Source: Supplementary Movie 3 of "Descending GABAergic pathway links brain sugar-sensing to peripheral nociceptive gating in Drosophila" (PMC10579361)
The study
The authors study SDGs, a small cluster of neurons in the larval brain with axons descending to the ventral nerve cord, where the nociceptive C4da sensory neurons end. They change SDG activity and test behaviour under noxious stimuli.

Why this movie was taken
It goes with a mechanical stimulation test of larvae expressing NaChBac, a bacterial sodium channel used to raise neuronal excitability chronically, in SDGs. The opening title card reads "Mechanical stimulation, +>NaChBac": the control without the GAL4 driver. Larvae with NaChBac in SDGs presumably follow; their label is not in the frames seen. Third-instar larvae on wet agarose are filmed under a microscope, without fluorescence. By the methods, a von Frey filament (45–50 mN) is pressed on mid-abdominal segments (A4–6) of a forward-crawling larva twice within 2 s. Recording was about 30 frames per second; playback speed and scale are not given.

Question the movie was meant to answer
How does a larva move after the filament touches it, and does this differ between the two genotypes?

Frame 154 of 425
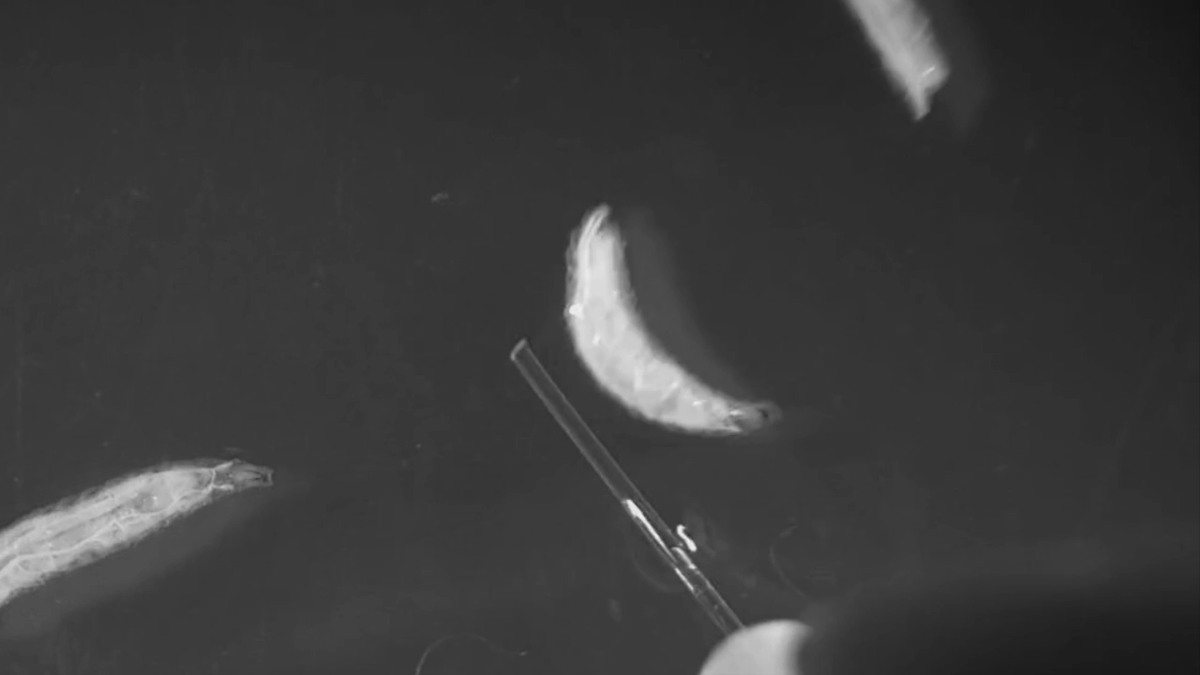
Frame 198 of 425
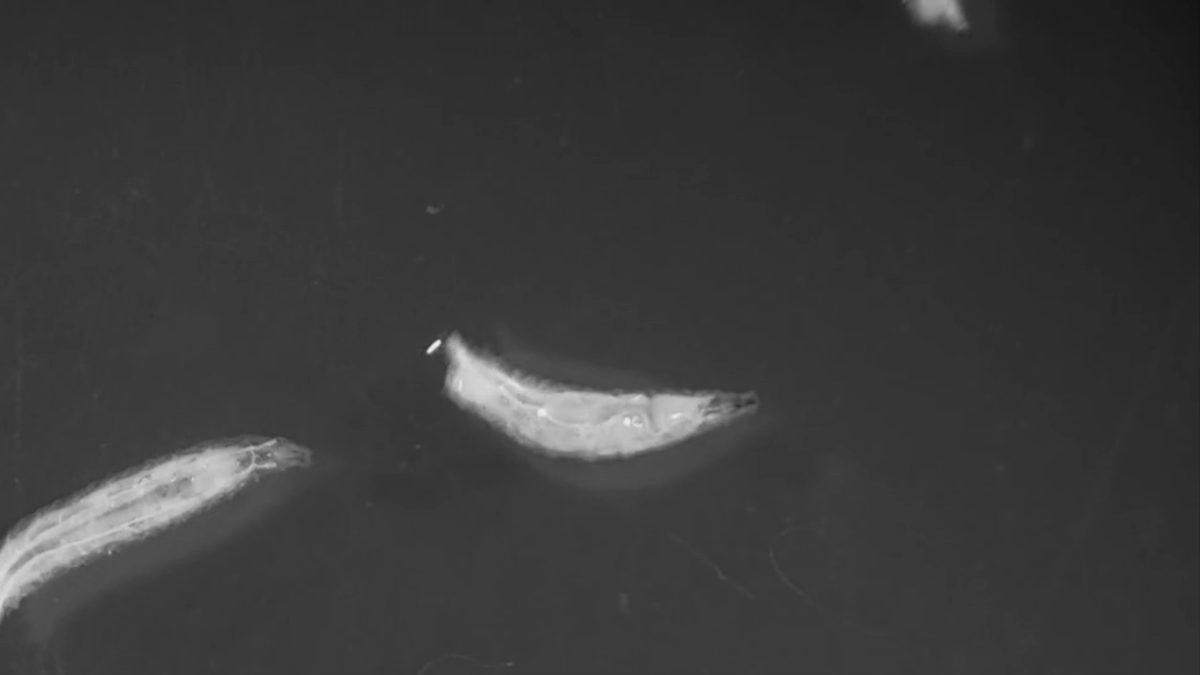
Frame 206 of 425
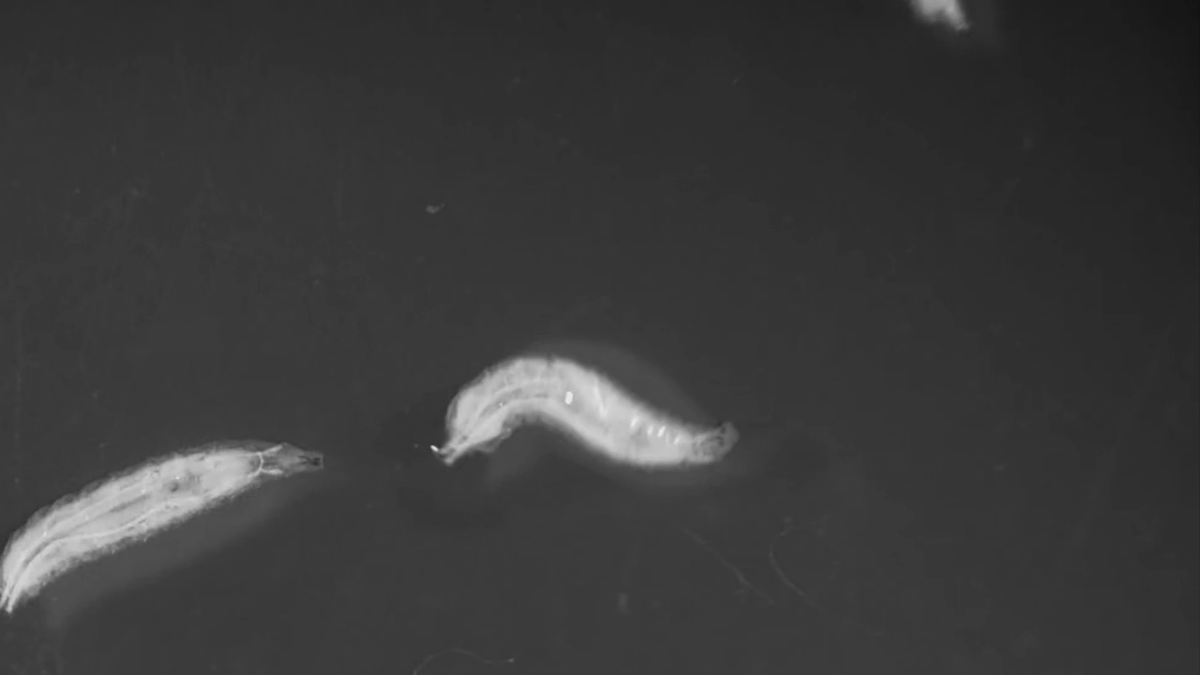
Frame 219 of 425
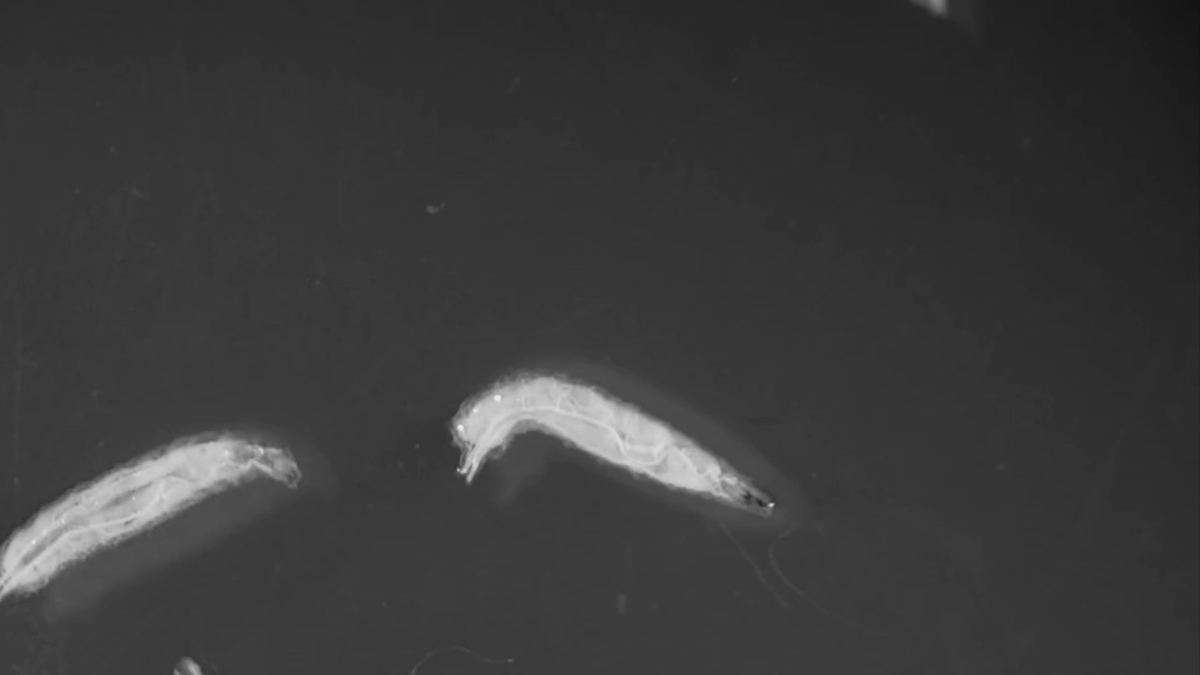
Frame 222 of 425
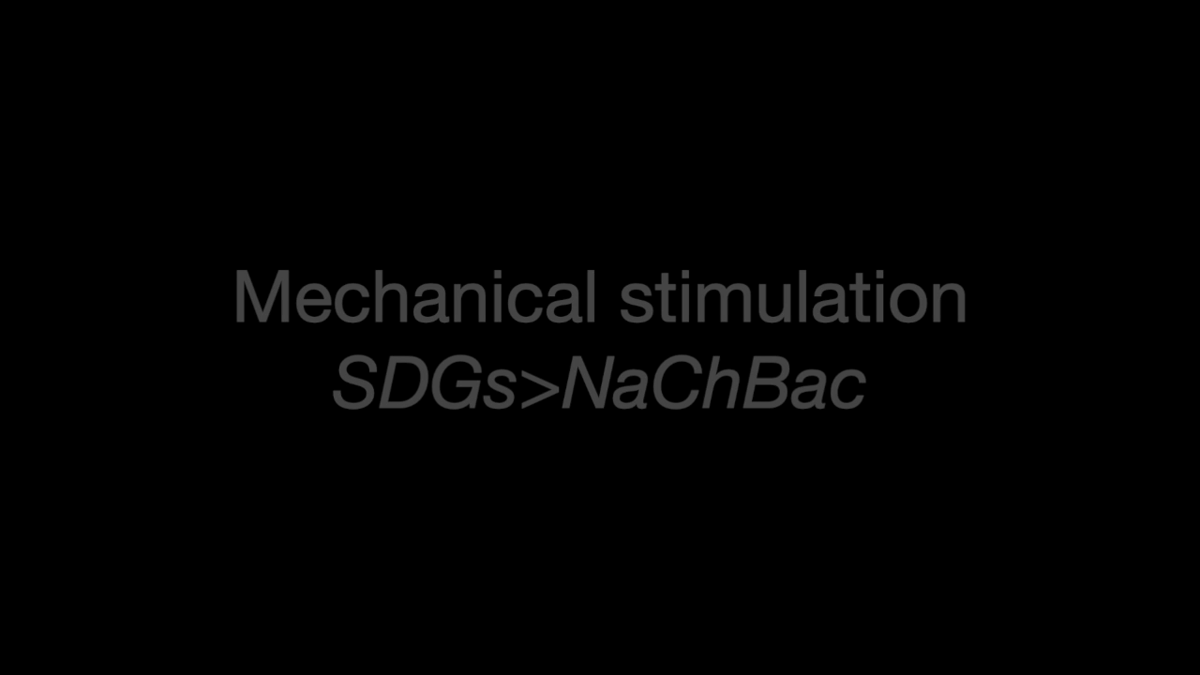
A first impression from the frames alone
The bend switches sides from the tail forward, possibly without reversing the sense of body rotation. Seen: at 194–198 the body is concave on the side away from the earlier poke. By 206 the rear is hooked to the opposite side while the front keeps its old curve, making an S. At 218–219 the rear stays hooked and the front straightens, with no filament in view. Established: larval escape is usually described as one held C with rotation, then crawling. Inference: one-sided motor drive may change sides segment by segment from the rear. If the small further trunk shift really is in the same rotational sense, bend side and roll direction can be separated. Elastic recoil or the tail letting go of the agarose could produce the first swing, but explains the held rear hook less well.

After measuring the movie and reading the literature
A rolling larva re-bends tail first, once
In one of three roll endings that could be followed closely, a control fly larva's rear end swung to the opposite side and its middle followed a few frames later, while the rotation seemed to be stopping, so this looks like leaving the roll rather than a new way of rolling.

What is not shown comes first. Whether muscles on one side drove this change cannot be tested in this movie, and the test of whether the body kept rotating after the change found nothing measurable but is weak. The tail-first order was seen in 1 of 3 roll endings that could be followed.

A larva poked hard curls into a C and turns about its long axis. In the control larva of Movie 3, as the roll ends, the rear third goes from +36 degrees at frame 198 to -37 at 200; the middle is still +33 at 200, about -5 at 203 and -40 at 206. The S is plain by eye from 200. The first reader's account needs one correction: the front was nearly straight before the switch and bent again to the old side during it, reaching +41 at 207, before straightening at 219. Displayed frames are often repeats, so each reversal is largely hidden in one step, and the second comes with a 22-pixel jump of the body. The filament had gone.

By eye, the tracheae leave the convex edge at about 154, are hidden until about 184, and reach the middle at 201-203: about one turn in one sense. The switch therefore comes as the back returns to the top, and the rear had been uncoiling since 186. I read this as leaving the roll, at about 65%. The clip ends before any crawling, so this remains inference.

Recoil or tail release may explain the fast swing. The rear bend then deepens to -74 by 216, which hints at active bending, but a stuck tail with a moving trunk could do the same. The middle's new bend fades to -18, which speaks against a lasting drive passing forward.

The other rolls disagree on order. The Movie 2 control shows a transient S, but its rear rejoins the front's side. The SDG-silenced larva keeps one C apart from a brief small dip. Movie 1 is too coarse for segment order and has only weak, non-specific S shapes.

The source paper's figure for this test plots only rolling probability, and the supplement passages found do not describe posture. The nearest paper opened, PMC13615696, already treats roll direction as separate from the starting bend and reports segments recruited together. What remains is one observed order of undoing a roll, of low to modest interest. Two key papers could not be read. Tracking many roll endings at full frame rate would show whether the rear regularly leads.

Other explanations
1) Side-switching motor drive within the roll programme, rear to front (about 10%). For: rear before middle, rear bend grows after the switch. Against: 1 of 3 roll endings; front does not switch and even re-bends to the old side; middle bend relaxes again (-43 to -18); no measurable rotation after 201; muscle imaging reports homologous muscles active together along the body in rolling (PMC13615696). Needed test, not possible here: left and right muscle or motor neuron activity.
2) Mainly passive: recoil or tail release for the swing, then a re-stuck tail holding the hook while the trunk moves (about 20%). For: swing done in one step, bright reflection at the tail tip at 197-198, middle reversal coincides with a 22 px body jump. Against: the rear bend doubles after the swing, though grip plus trunk movement could do this. Needed test, not possible here: substrate contact and force.
3) Artefact of repeated or dropped frames or midline error (under 5%): shapes are plain by eye on both sides of the gap; exact timing is not reliable.
4) Push by the filament (under 2%): out of view from about 170.

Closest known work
PMC13615696 (J Exp Biol 2026; passages and discussion read) is nearest: a circumferential muscle wave, segments recruited together, roll direction set by the order around the circumference 'irrespective of the initial orientation of the C-bend'. So separating bend side from roll direction is not new. What is left as new: the order in which one larva undid its roll, tail then middle; not found in the passages read. 
PMC5869015 (eLife 2018; one passage returned): bend only, roll, and bend + crawl as separate states; no tail-first switch in that passage. 
PMC11357356 (eLife 2024; one passage returned): rolling defined as rotation in a C shape; nothing there on how the C ends. 
PMC10743538 (Cooney 2023) could not be opened and Liang 2025 was not found; either may describe this.

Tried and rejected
Continued rolling with the switched bend: not supported (-1 to +1 rows after 201) but not excluded, as the measure is insensitive. Head-first or all-at-once reversal: rejected for this event. Movie 1 repeats: the S hits of the first pass were title text and were discarded; rerun without title frames and with a shrunken-larva positive control. A close view of Movie 1 was badly cropped and showed nothing useful. Same larva after the first touch (89-126): no free side switch. Movie 2 SDGs>Kir2.1 at 322-332: the bend changes from the head while the filament presses, so not comparable, but it shows that tail-first is not the rule. Movie 2 control frames 163-164 unreliable because of glare and the hand; midline fits there are noisy until about 174.

